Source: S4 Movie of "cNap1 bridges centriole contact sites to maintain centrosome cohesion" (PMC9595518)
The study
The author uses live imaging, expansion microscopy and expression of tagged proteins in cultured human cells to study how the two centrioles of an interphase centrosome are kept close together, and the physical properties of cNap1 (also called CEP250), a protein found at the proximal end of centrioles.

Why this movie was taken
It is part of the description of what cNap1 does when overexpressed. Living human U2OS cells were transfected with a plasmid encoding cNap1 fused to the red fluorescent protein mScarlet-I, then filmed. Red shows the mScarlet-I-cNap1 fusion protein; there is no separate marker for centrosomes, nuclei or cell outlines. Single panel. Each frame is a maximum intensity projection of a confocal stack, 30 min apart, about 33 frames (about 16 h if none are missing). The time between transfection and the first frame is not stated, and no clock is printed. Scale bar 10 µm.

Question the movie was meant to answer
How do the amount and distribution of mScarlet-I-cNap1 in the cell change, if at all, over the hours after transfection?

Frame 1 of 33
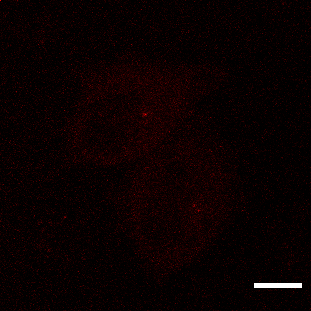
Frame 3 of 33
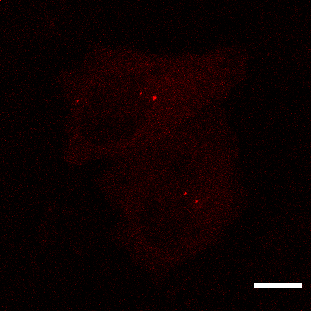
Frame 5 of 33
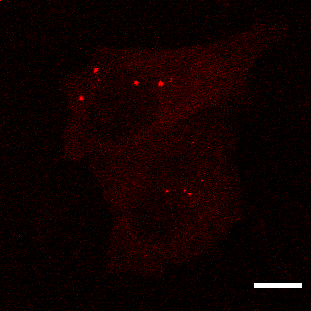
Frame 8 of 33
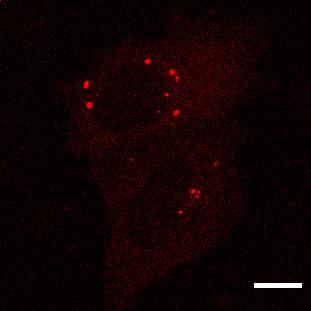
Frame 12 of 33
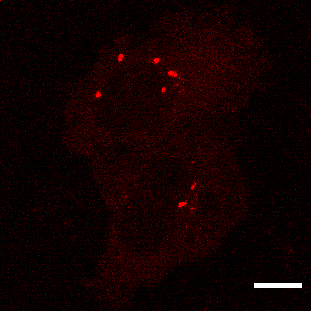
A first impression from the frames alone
Two assemblies that first appear side by side part early, stay apart for hours and end as the close unfused pair: possibly one split centrosome. Seen: the upper cell starts with one focus. By frame 3 a weaker focus lies about 3 µm away, and by frame 4 a focus lies about 5 µm away. If these are the same object, it grows into the large neighbour, stays roughly 4-7 µm from the main assembly through about frame 20, then comes back to about 2 µm at frames 30-33 without visible fusion. Known: cNap1 sits at the proximal end of each centriole. Inference: each body could be cNap1 built on one centriole, so this would be a centrosome that loses cohesion as cNap1 rises and partly re-pairs hours later. The centriole inside each body could then hold them apart. This differs from reading all of them as free cytoplasmic condensates. The notes treat the closing pair as arbitrary neighbours.

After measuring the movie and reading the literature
Neighbouring cNap1 blob is probably just another droplet
In one cell, two bright spots of a centriole-glue protein are first seen 3 µm apart, drift to over 7 µm and end about 2 µm apart, but the second spot brightens like a droplet far away in the same cell, so a centrosome that split and re-paired is not shown.

The test that would decide this cannot be run: the movie has no centriole marker, and neither do the four other overexpression movies opened. What follows concerns one pair of spots in one of two cells.

The upper cell begins with one red focus (M). A second (N) becomes its large neighbour and ends beside it. Could they be one centrosome that came apart and drew together?

The distances are largely real: 3.1 µm at frame 3, 5.2 at frame 4, up to 7.6 in mid-movie, 3.4-5.1 at frames 21-29 and 1.7 at frame 30, with two peaks about 2.7 and 2.0 µm apart at frames 32 and 33. But no parting is seen, because N is first detected 3 µm away. A dim frame 4 focus is at least as good a successor to the faint frame 3 spot. N also passes 1.5-1.8 µm from another body at frames 15-16 and leaves unfused, so identity is insecure and unfused closeness is not special to M and N.

If a focus with two centriole loads divided, M should dim and N should start with a share. M instead keeps rising and N starts dim. From frame 4 to 7 N has 0.88-0.99 of the brightness of body A, which appears in the same frame 16 µm from M. Cytoplasmic signal rises about sixfold above background meanwhile. That suits condensates forming from a rising pool; it is inference, and M has saturated pixels from the start.

Three measurements go the other way. Three of six new foci measured at frames 3-6 arise within 6 µm of M. Uncorrected M-N motion is weakly coupled (r 0.30, p 0.034), although M-A is similar (0.33); after drift correction M-N falls to -0.20 (25 steps). Two other bodies, B and C, brighten faster than N. So condensates may be seeded near M.

In S5 and S6 (2 of 2 patch movies) neighbours stay apposed and unfused for many frames. Endogenous centriole foci in S1 Fig stay about 0.25-1.2 µm apart.

The paper captions this movie as condensate formation and reports a threshold and coalescence. It shows both centrioles at one large cNap1 body and a small split fraction with wild-type cNap1. Splitting and rejoining was already filmed with markers in U2OS (PMC5918241); the C-Nap1 C-terminal domain is known to split centrosomes (PMC4038944).

Verdict: distance history partly confirmed, split-centrosome reading not supported but not excluded. N is most likely an ordinary condensate (about 75%, judgement).

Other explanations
1. Split centrosome that partly re-pairs: about 8%. For: N is born near M; centrioles are known to split and rejoin in U2OS. Against: no parting seen; N starts dim while M rises; growth matches remote A; identity gaps; small split fraction (>1.6 µm) with wild-type cNap1, read by eye as about 0.14 in Fig 5A and 0.06 in Fig 5I. Not excluded: a second centriole that lights up late.
2. N is a condensate seeded near M or tied to it by unseen rootlet fibres: about 10%. For: 3 of 6 new foci near M; cNap1 binds rootletin fibre ends and moves with them. Against: no coupling after drift correction; fibres not imaged.
3. Track swap, so early N is not late N: can coexist with the above; possible at frames 3-4, 14-17, 30-32.
4. Both centrioles inside M: M is a close doublet or cluster at several of frames 6-12, later single; fits Fig 3C but also local merging. Not testable.
5. Display artefact: rejected for the main pattern; frames 27 and 31 are dropouts.

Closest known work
PMC9595518 (opened): same movie; patch formation, coalescence, endogenous spacing changes. Differs: no tracked pair, no claim that overexpression splits a centrosome.
PMC5918241 (opened, passages): nearest to the proposed event. GFP-Centrin1 or NEDD1 imaging shows interphase centrioles splitting and rejoining in Cal51, HeLa, RPE and U2OS; about 10% split beyond 1.5 µm. Differs: real markers, no cNap1 overexpression.
PMC4038944 (opened, passages): overexpressed C-Nap1 C-terminal domain forms patches and splits centrosomes. Differs: truncation, fixed cells.
PMC9597181 (opened, search words gave no match): not used. PMC4441491, PMC4423223: abstracts only.
Left as new: nothing shown; only an untested link of full-length cNap1 overexpression to splitting.

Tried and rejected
S7 as the same field with rootletin: red channels uncorrelated (r at most 0.10) and described as HeLa. Co-movement: raw M-N coupling weakly positive, gone after drift correction, which was checked only on a synthetic shift (a check failed with an error). Brightness inheritance: argues against a divided focus but saturation limits it. Lower cell's two similar foci, 1.3-2.8 µm apart at frames 1-3 (from a check positions): a plausible centriole pair, also unmarked.

